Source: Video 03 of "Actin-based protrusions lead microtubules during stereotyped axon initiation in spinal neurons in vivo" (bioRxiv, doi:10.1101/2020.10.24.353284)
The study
The authors label scattered single cells in the spinal cord of living zebrafish embryos, film them by time-lapse confocal microscopy from about 16 hours post fertilisation, and examine where and how newborn neurons start an axon.

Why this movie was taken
It is part of the basic description of axon initiation in different neuronal subtypes. It shows one DoLA (dorsolateral ascending) neuron, in green; the label is probably a mosaically expressed fluorescent membrane marker, and the embryo probably untreated wild type, but the caption states neither. Images are 3D reconstructions of confocal z-stacks; neighbouring cells were sometimes edited out in this study. The same cell is shown in two views: transverse (top) and lateral (bottom). White arrows mark the axon tip. The printed clock runs from -25 to 310 min, about 5 min per frame; 0 is defined as the first time point with a persistent protrusion that later becomes the axon. Scale bar 10 µm.

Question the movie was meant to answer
Where on this neuron does the axon first appear, and in which direction does it extend over time?

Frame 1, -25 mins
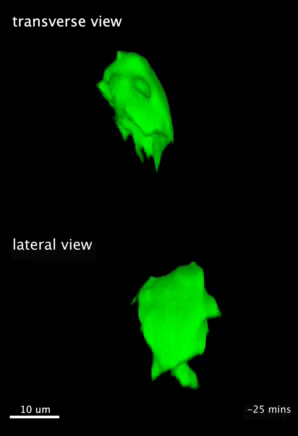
The system is a single newborn DoLA neuron in the living zebrafish spinal cord, seen across the cord and from its side. From other work, DoLA cells are dorsal interneurons whose hallmark is a dorsolateral ascending axon, running toward the head (PMC4153448). Newborn spinal neurons first send two long, transient protrusions along the basal surface and detach apically; once these retract, the cell rounds up and becomes rich in filopodia. The axon then emerges directly from the cell body, usually ventrally, and not from an existing long process as in culture (PMC6584357). The movie asks which site on the cell body wins, and which way the axon then grows.

At 25 minutes before the defined start, the neuron has not yet committed to an axon. Its soma, roughly 20 by 14 µm in lateral view, carries several short, tapering or sheet-like processes and no long neurite. The largest leave the lower end, which is ventral if dorsal is up, as is conventional; the transverse view shows a cluster of spikes there. Smaller ones leave the two sides, along what should be the head-tail axis. The cell is therefore already exploring, with a possible ventral bias, but one frame cannot tell which processes will last.

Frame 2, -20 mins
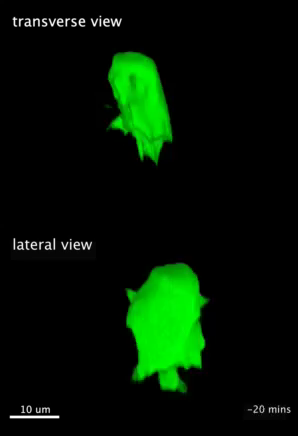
The neuron is still exploring: within five minutes it remodels most of its small protrusions without extending any into a neurite. In the lateral view, the broad sheet on one flank has shrunk to a short spike, while the opposite flank now carries a stubby spike where there was a thin filament. Such fast turnover fits actin-driven protrusions that grow and collapse within minutes, though actin is not labelled here. It matches the burst of filopodial activity described in rounded spinal neurons before axon formation (PMC6584357).

The ventral end behaves differently. It keeps a process about 4–5 µm long, now with a small side prong at its tip, and the soma edge around it has become broader and more ragged. The transverse view also still shows ventral spikes, plus a more prominent spiky process from one side of the lower soma. This modestly strengthens the ventral bias suggested earlier, but only the region is clearly persistent. At this sampling, individual spikes could have been replaced, and none can yet be called the axon.

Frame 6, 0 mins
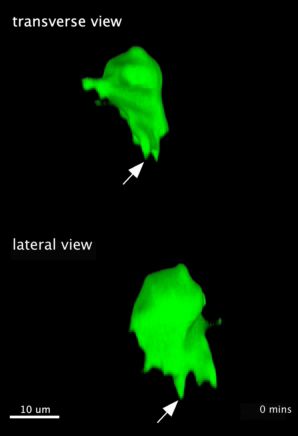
The neuron now has its future axon, emerging from the ventral end of the soma where its protrusions had already concentrated. The marked process is a tapered spike about 5 µm long. It is barely larger than its ventral neighbours, so its identity comes from what it does later, not from any visible specialisation yet.

Over these 20 minutes the ventral end was never bare, but its form kept changing: separate prongs, then one broad, blunt extension at -5 min, then distinct spikes again. The site therefore looks more stable than any single protrusion. This fits a local zone of sustained actin assembly, perhaps set by intrinsic polarity or an external cue, from which one spike is then stabilised.

Elsewhere, protrusions are less consistent. In the transverse view, the lower side process has gone, while a higher one appeared, retracted and re-formed, now with a knobbed tip. Exploration thus continues away from the axon site, and initial outgrowth is ventral, not yet along the head-tail axis.

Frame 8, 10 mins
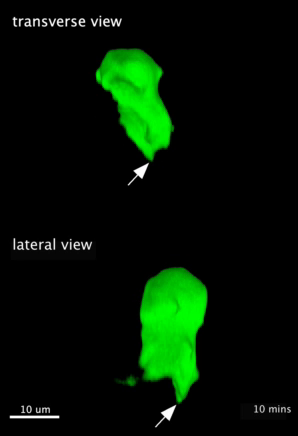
The neuron is consolidating its ventral protrusion rather than lengthening it. The several separate ventral spikes give way to a pronged, web-like extension at 5 min, then to a single wedge with a broader base. Its tip has advanced by only about 1 µm and it is still roughly 5 µm long. The marked filament at 5 min is very thin, so continuity may belong to the growing base more than to any one spike. Membrane filling in between neighbouring spikes, with retraction of others, could produce this. In companion movies of other neurons from this study, F-actin persists at the baso-ventral end while few microtubule plus-ends enter the nascent axon, so actin is the likelier support at this stage; neither is labelled here.

Elsewhere the cell withdraws: the knobbed side process in the transverse view shortens to a stub, and the lateral outline narrows from about 17 to 14 µm. This fits protrusive activity becoming focused ventrally, though exploration has not stopped, because a faint, thin process now appears beside the opposite ventral corner. Outgrowth remains ventral, with no turn along the head-tail axis.

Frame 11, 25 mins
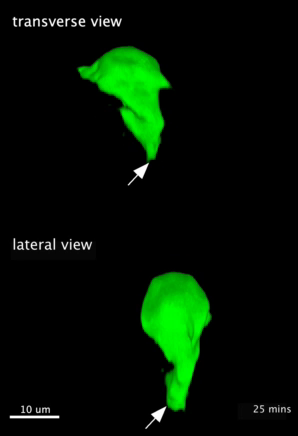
The neuron is turning its broad ventral end into a distinct axon stump, mainly by narrowing the cell body around it rather than by advancing the tip. At 15 min a waist separates the rounded soma from a flared ventral skirt. By 20 min the skirt has drawn in to a cone ending in two lobes, and by 25 min there is one blunt process about 4 µm wide. The lower cell has roughly halved in width in lateral view and also slimmed in transverse view, so rotation of a flat sheet is an unlikely explanation. The tip gained at most 1–2 µm. Flank retraction by actomyosin could do this, although neither actin nor myosin is labelled.

The faint process beside the ventral corner has gone. However, the upper soma re-extends a spiky side process by 20 min and adds one opposite by 25 min, so my suggestion that protrusive activity was becoming focused ventrally was premature. The axon still points ventrally.

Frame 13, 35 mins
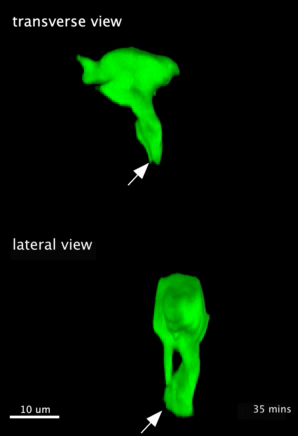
The neuron is now separating its soma from the ventral axon by thinning the region between them. In the transverse view, the cell just above the axon narrows from about 8 to 4 µm by 35 min, leaving a stalk roughly 12 µm long. The tip advances only about 1 µm, so much of this length is recovered from former cell body rather than added at the tip. Soma rounding or cortical contraction could do this.

Consolidation into one process is incomplete, so calling it a single stump at 25 min was premature. At 30 min two short spikes hang from the soma beside the axon; by 35 min a thin strand spans from soma to distal axon, enclosing a gap. A spike may have grown down to meet the axon, or a thin membrane sheet, partly too faint to render, may be opening.

The distal axon widens from about 4 to 6 µm, perhaps beginning a growth cone. Side processes on the upper soma still remodel, one disappearing and returning as a blunt lobe. Growth remains ventral.

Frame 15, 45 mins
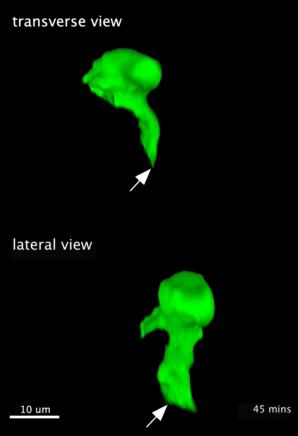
The neuron is resolving its ventral outgrowth into one continuous axon while its soma rounds up. The gap between the side strand and the axon fills from the soma end, leaving only an open notch by 40 min, and is gone by 45 min. This weakens my suggestion that a membrane sheet was opening; more likely the strand was drawn in or merged through membrane filling, though self-fusion cannot be resolved here.

The tip barely advances (at most about 1 µm). Meanwhile, the soma shortens from about 20 to 16 µm across in transverse view, losing its pointed side opposite the spiky process, probably through cortical contraction. The axon is ribbon-like, 6–7 µm wide distally in lateral view but tapering to a point in transverse view, perhaps because it is spreading along the basal surface.

Exploration persists: a side process at the base of the soma lengthens to about 5 µm along the head-tail axis. It is separate from the marked axon, which still points ventrally.

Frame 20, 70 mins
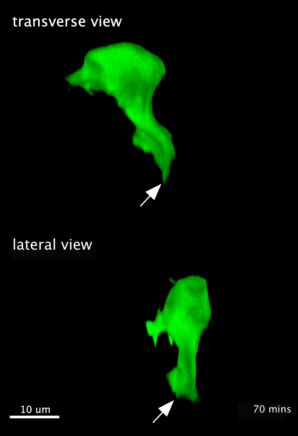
The neuron is shaping its ventral outgrowth into a shaft with a broader end rather than clearly lengthening it. Cell length rises by about 4 µm in transverse view but falls by about 3 µm in lateral view. Nearly all the net rise comes between 60 and 65 min, mainly from upward extension and enlargement of the soma, so tilt, a change of viewpoint or soma reshaping explains this as well as growth does. In lateral view the shaft thins from roughly 5–6 to 4 µm while the distal end stays near 6 µm, consistent with an early growth cone.

That end repeatedly extends lobes or spikes toward one side along the head-tail axis: a foot at 55 min, largely withdrawn by 60, then a spike at 65 and a lobe at 70. This may be early sampling of its future path, but the axon has not turned.

The soma rounding I described at 45 min was transient: the soma stretches back to about 20 µm in transverse view and tapers into the axon. Its side process along the head-tail axis lengthens to about 9 µm and forks at 60 min, then shortens again to about 5 µm by 70 min, so the axon site has not silenced exploration elsewhere.

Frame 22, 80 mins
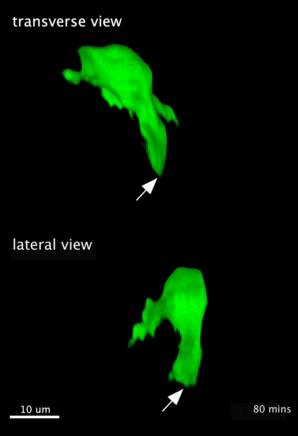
The neuron is now extending its soma side process faster than its marked axon. In lateral view this process grows from about 5 to 10 µm, obliquely along the head-tail axis and ventrally. It first spreads into a broad lobe at 75 min, then draws out into a jagged arm. A new spike beside the upper axon in transverse view reaches the same dorsoventral level, so it is probably the same arm seen end-on. That would place it on the axon's side of the cell. Sustained actin assembly could drive this growth, but whether microtubules stabilise it is unknown, and it may still retract.

The axon makes no net advance, with total cell length falling 1–2 µm in both views. A gap opens beside its shaft at 75 min and closes by 80, and its one-sided lobe shrinks to a small spike, so that sampling was again transient. In transverse view, the soma loses its bulge above the axon and tapers more smoothly into it. The axon still points ventrally.

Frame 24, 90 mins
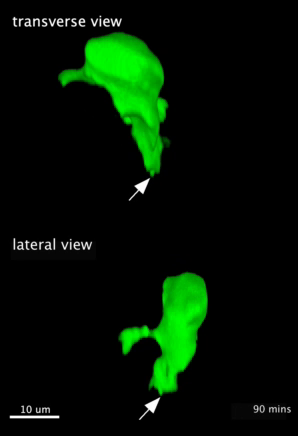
The neuron is shifting its axon toward one side along the head-tail axis, the same side as the soma arm, with little lengthening. At 85 min the distal axon re-forms its one-sided lobe, with a small gap beside the shaft. By 90 min the gap has closed to a groove, the opposite edge has drawn in, and the marked tip sits about 4–5 µm to that side while the upper soma stays put. My reading of this one-sided sampling as merely transient was therefore too strong. Repeated adhesion on one side with withdrawal on the other could steer the axon this way, although cell tilt may contribute, and the axon still points mainly ventrally.

The soma arm stops gaining length but changes form: its base thins to a narrow neck at 85 min, leaving a broad paddle that becomes a hooked end by 90. That resembles a growth cone on a thin neurite, but could equally precede collapse. In transverse view, the soma re-rounds, so its smooth taper did not last.

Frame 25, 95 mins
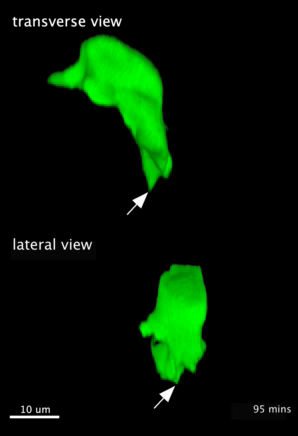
The neuron abandons its soma arm and broadens its ventral outgrowth, so neither path seen at 90 min has yet been consolidated. In lateral view the arm collapses from about 8 µm to a 3 µm stub within five minutes. Its hooked end therefore preceded collapse rather than acting as a lasting growth cone. Loss of basal adhesion or of its actin support could cause so fast a withdrawal. Missing microtubules need not be the reason, because the earlier transient basal protrusions of these neurons contain dynamic microtubules and still retract (PMC6584357).

The ventral region re-expands to about 11 µm wide, with a small gap below the arm stub, and ends in separate points. The marked point lies about 3 µm back from its 90 min position, so the one-sided shift I took as possible steering was not sustained. In transverse view the axon also ends in two lobes, and the cell lengthens by about 2–3 µm; the lateral view shows no matching gain, but its flat dorsal edge suggests clipping.

Protrusion continues on the upper soma, whose side process lengthens slightly. The axon still points ventrally.

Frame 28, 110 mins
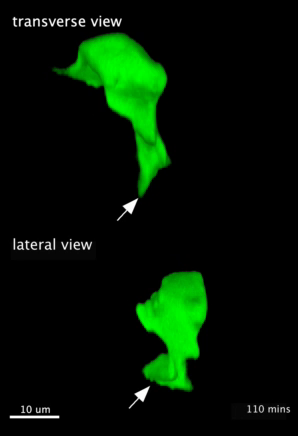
The neuron is separating a narrow shaft from a wide distal growth cone, which now spreads along the head-tail axis. At 100 min the gap below the arm stub enlarges, leaving only a thin strand between stub and distal lobe. By 105 min both strand and stub are gone, and by 110 min the shaft is about 4 µm wide in lateral view, ending in a foot about 10 µm across. The transverse view also thins there, so this is real remodelling, probably flank retraction combined with spreading of the distal end on its substrate.

The foot reaches mainly toward the former arm's side, carrying the marked tip about 5 µm that way while the ventral edge gains only about 1 µm. I discounted this shift too readily at 95 min: the bias recurs, though a smaller opposite point means direction is not settled. Ventral growth may be giving way to longitudinal exploration.

The soma still protrudes, with a lobed bulge dorsal to the lost arm.

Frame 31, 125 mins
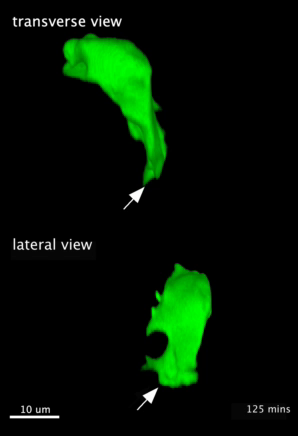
The neuron does not hold the narrow shaft and wide foot it had at 110 min, so my reading of a consolidating shaft was premature. In lateral view the shaft thickens from about 4 to 7 µm and merges with a blunt distal end. In transverse view that end slims from about 6 to 4 µm, and its outward spike is withdrawn. The outgrowth is therefore flattening into a sheet along the head-tail axis, possibly by spreading on the basal surface, while the transverse length falls 2–3 µm. The marked tip returns about 2 µm toward the shaft.

The bias toward the former arm's side nevertheless persists. Soma spikes there remodel at 115 min and lean ventrally at 120 min; by 125 min, shortened soma points and a distal spike flank a rounded gap. This lasting notch may reflect an unlabelled neighbour being skirted, or simply incomplete membrane filling.

On the upper soma, the side process forks, then shortens into blunt lobes. The axon has neither lengthened nor turned.

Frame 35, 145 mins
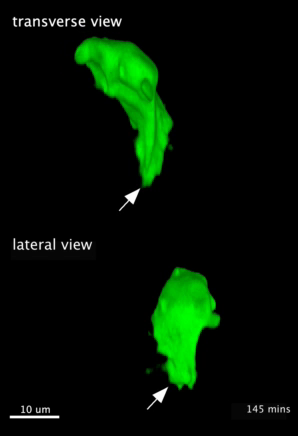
The neuron is still trying and discarding lateral paths, and its axon gains no measurable length. On the former arm's side, soma spikes merge into a drooping lobe by 135 min, thin to a forked arm about 4–5 µm long at 140, then vanish into a broadened flank by 145. This second arm lasts only minutes, as the earlier small spikes did, which fits a brief actin-driven trial (actin is not labelled).

The notch nearly closes by 140 min and is mostly gone by 145, so incomplete membrane filling now seems likelier than my suggested neighbour. The distal foot withdraws its spike on that side, leaving faint specks, perhaps unrendered thin filaments. The axon end narrows from about 8 to 6 µm in lateral view but widens from 4 to 6 µm in transverse view, suggesting rounding or twisting.

A new knob on the opposite soma flank, also seen end-on in the transverse view, weakens the one-sided bias I called persistent. The axon still points ventrally.

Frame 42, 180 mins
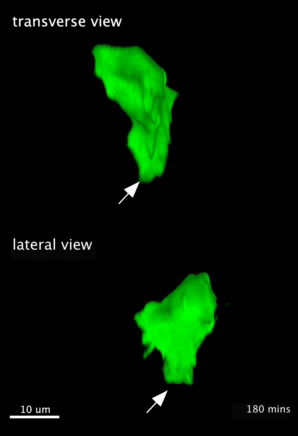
The neuron shifts its protrusive activity back toward the soma, while its ventral axon stays short and blunt. The distal end spreads into a ragged foot about 10 µm wide at 165 min, but the foot is gone by 170 and the axon ends about 6 µm wide. Cell length falls about 2 µm in both views, so the axon has made no net advance.

On the former arm's side, separate lobes and a hooked process give way to a broad soma shoulder, kept from 170 to 180 min, with a small spike angled ventrally below it. A transverse-view spike at roughly the same level may be this shoulder seen end-on. The dorsal soma meanwhile moves about 5 µm the other way, skewing the cell, perhaps through cortical contraction or tilt.

The opposite flank re-forms spikes until 170 min, then smooths, so the knob I used at 145 min to weaken the one-sided bias did not last. The shoulder is probably another actin-driven lateral trial; the axon still points ventrally.

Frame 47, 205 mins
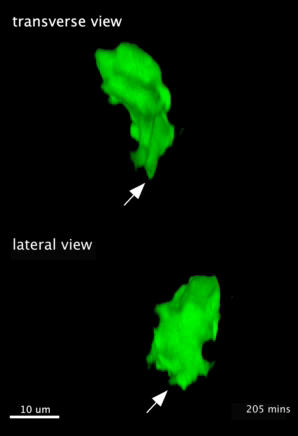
The neuron is moving its protrusive activity from the soma back to its ventral end, which now spreads both ways along the head-tail axis without gaining net length. In lateral view the distal axon re-forms a foot, widening from about 6 to 10 µm by 190 min. A separate lobe on the former arm's side droops further by 200 min, and by 205 min lobe and foot have merged into a ragged base about 14 µm wide. On the opposite flank, a notch above the foot opens, changes shape and becomes rounded again.

The soma shoulder lasts until 200 min, then withdraws 3–4 µm within five minutes, supporting my reading of it as a lateral trial. In transverse view the soma becomes more rounded above a slimmer, curved outgrowth with a pointed tip, so the ventral spreading is a thin sheet, probably actin-driven and following the basal surface. Renewed spreading on the opposite flank further weakens a one-sided bias; no direction is settled.

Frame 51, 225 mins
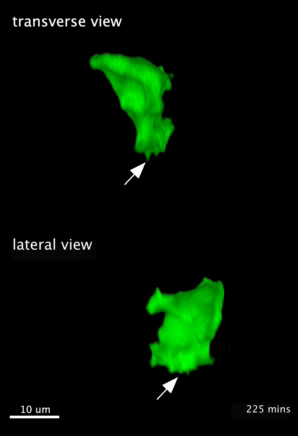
The neuron is pulling its ventral axon back while that end stays highly protrusive, so 225 minutes after initiation it still has no elongated axon. The marked tip withdraws about 3–4 µm in both views, mostly after 215 min, and the cell shortens by about 6 µm in transverse and 3–4 µm in lateral view. At 215 min the end is a single point; by 220 min it splays into several spikes, and by 225 min it is a blunt, toothed edge about 13 µm wide in lateral view. It is also several micrometres thick in transverse view, so my description of a thin sheet no longer fits. The nascent axon thus remains a protrusive site without entering growth. A companion neuron in this study kept its nascent axon only about 30 minutes before growing, so this cell's delay is long; what holds it back is not visible.

The soma re-forms an arm on the former arm's side, but more dorsally, which persists from 210 min and thickens to about 4 µm long. In transverse view the dorsal soma is drawn into a flattened, pointed shape. The notch on the opposite flank fills in, leaving only a small ventral point there. Neither longitudinal direction is yet chosen.

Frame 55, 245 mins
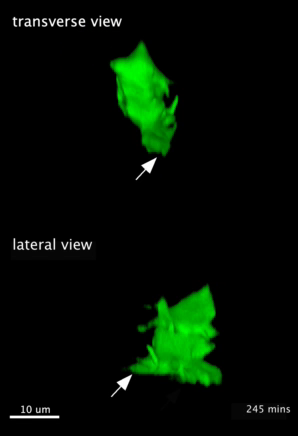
The neuron abruptly redirects its outgrowth along the head-tail axis in the last five minutes, its clearest change of direction so far. Until 240 min the ventral end only remodels its spikes, staying about 12–13 µm wide. By 245 min it spans about 18–19 µm, and the marked tip has become a tapered process on the former arm's side. The marked position jumps about 10 µm, but only about 5 µm is new reach, because a different part of the end now leads. The transverse view shows no ventral advance, as expected for longitudinal growth.

A blunt foot also extends slightly on the opposite side, so this could still be another trial. Even so, I dismissed the one-sided bias too readily at 205 min. Actin-driven spreading followed by microtubule capture could fix this branch, though neither is labelled.

The dorsal soma arm breaks up into short lobes by 230 min, then spikes and separate specks, perhaps linked by unrendered filaments. The opposite flank becomes notched, so exploration persists.

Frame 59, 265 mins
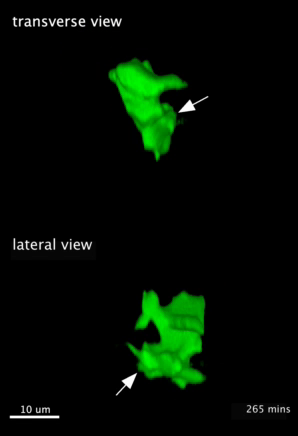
The neuron keeps its ventral outgrowth turned toward the former arm's side but does not extend it, so the abrupt reach at 245 min has not yet become an axon. In lateral view the tapered tip thickens into a blunt lobe by 255 min and slips back about 1–2 µm. The opposite foot loses about 3 µm within five minutes, so the end narrows from about 18 to 14 µm. Persistence of the marked side suggests partial stabilisation, perhaps by adhesion or microtubules (neither labelled). From 260 min this end is lobed, and at 265 min a thin spike angles dorsally from it.

In transverse view the marker moves to the side of the outgrowth, but a ventral point remains; the tip is now judged to lie there, rather than having retracted.

The soma still competes. In transverse view one side process lengthens, then withdraws by 265 min, while another, facing the axon's side, grows to about 5–6 µm. In lateral view a ridge about 3 µm thick has formed at the same level, running some 8 µm along the soma, so this second process is probably a shelf seen end-on rather than a single arm. A drooping process also overhangs the axon in lateral view.

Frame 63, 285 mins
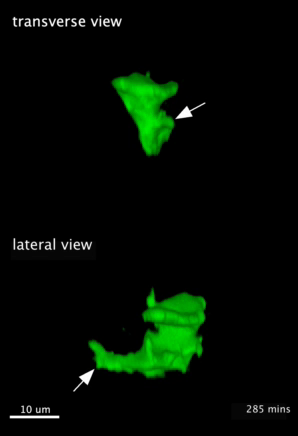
The neuron is now converting its ventral outgrowth into a longitudinal axon, toward the former arm's side, which is rostral by the authors' description of this cell and as DoLA identity predicts (PMC4153448). In lateral view the tip advances about 1 µm by 270 min, then 3–4 µm per frame, and mostly slows by 285. This is genuine lengthening: the far side of the soma stays put while a shaft 2–3 µm thick emerges, reaching about 8 µm beyond the soma. The transverse view shows it end-on, so no advance appears there. The turn at 245 min thus looks like the start of this growth. In companion neurons microtubule plus-ends become enriched only when the axon grows, so they may be entering this shaft now (unlabelled). An earlier arm of similar length collapsed, so permanence is unproven.

Meanwhile the opposite ventral foot withdraws about 3 µm and the cell shortens dorsoventrally by 2–4 µm, perhaps releasing membrane for the axon. By 285 min the tip has a dorsally hooked lobe, suggesting an exploring growth cone. The soma's drooping process is gone, but the shelf along its axon-facing side persists, now jutting slightly rostrally beyond the soma, and a dorsal spike has re-formed.

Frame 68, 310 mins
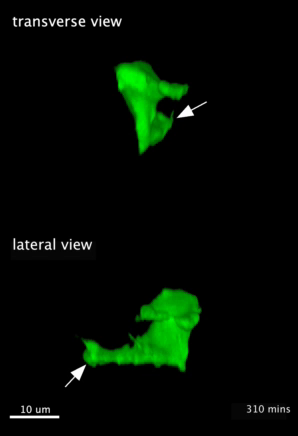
The neuron keeps its longitudinal axon and goes on exploring from its end. The axon has now stayed near full length for about 30 minutes, whereas the earlier soma arm held a similar length for only about 10, strengthening my reading of a committed turn. In lateral view the tip advances about 2 µm by 300 min, then holds position. Its hooked lobe is replaced at 290 min by a knob, which spreads and sprouts spikes at 295, rounds at 300, and by 310 min carries a thin dorsal filament, seen in both views, ahead of a shaft 2–3 µm thick. This behaviour fits a pausing growth cone, probably with actin exploring ahead of shaft microtubules (both unlabelled).

The soma remains active: its dorsal spike withdraws by 300 min, while the shelf facing the axon's side persists, with its rostral end projecting a few micrometres past the soma, parallel to the axon. The opposite ventral flank briefly re-forms spikes without growing.

The axon therefore arose ventrally, spent about four hours remodelling there, then turned along the head-tail axis and grew rostrally, as DoLA identity predicts. Formation of the nascent axon and its later growth are separate steps in this cell.

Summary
A newborn spinal neuron makes its axon directly from the cell body, not by promoting an existing neurite (PMC6584357). In companion movies from this study, F-actin persists baso-ventrally, few microtubule plus-ends enter the nascent axon, and an axon-like protrusion can form in nocodazole; plus-ends become enriched only once the axon grows. Neither polymer is labelled here. Before time 0 this DoLA neuron already concentrated spikes at its ventral end (-25 min), and the nascent axon was marked there at 0. By 35 min, narrowing of the cell above it had made a ventral stalk with little tip advance. For about four hours the stalk was repeatedly remodelled without sustained elongation, while soma processes came and went, including an arm that reached about 10 µm at 80 min and collapsed to a stub by 95 min. The ventral end spread both ways along the head-tail axis by 205 min and had pulled back by 225 min. At 245 min it reached toward one side, paused, then lengthened mostly between 270 and 285 min. By 310 min a longitudinal axon extended roughly 10 µm beyond the ventral cell body, its tip still producing filaments.

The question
The axon first appears at the ventral end of the soma and initially points ventrally, then turns along the head-tail axis and grows rostrally. The movie answers the site clearly at the level of a region: ventral spikes precede time 0, and the marked protrusion arises among them at 0. Which individual spike became the axon is less certain, because the end repeatedly re-formed. Early views (35 and 95 min) show ventral outgrowth, whereas 245–310 min show the lateral-view turn. The head end is not marked in the frames; that the turn is rostral rests on the authors' description and fits the ascending axon of DoLA cells (PMC4153448). Recording stops while the axon is short.

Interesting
1. The nascent axon formed about four hours before lasting longitudinal growth, much longer than the roughly 30 minutes in a companion neuron. Initiation and growth are therefore separable, and site and direction may use different cues. The delay is clear in this cell; separate cues are a guess. Test by filming more DoLA cells with microtubule plus-end and actin reporters, asking whether plus-ends arrive only near the turn, and by perturbing laminin or guidance receptors.

2. A soma arm grew to about 10 µm on the side the axon later took, yet collapsed within five minutes. Both may read the same directional cue, with only the ventral process able to persist. The collapse is clear; the shared cue is speculative. Image actin, adhesion and microtubules in both processes, and ablate the ventral process to see whether an arm takes over.

3. The cell shortened dorsoventrally from 95 to 310 min, from about 24 to 17 µm in lateral view. More than half of that loss came before rapid axon growth began after 270 min, so axon growth cannot explain it all, though the last 2–3 µm accompanied it. The transverse view suggests a larger fall (32 to 19 µm), but the two views disagree in size, so tilt or viewpoint contributes. Membrane transfer or tension is possible; confidence is low. Measure cell volume and surface area, sever the axon, or locally inhibit myosin.

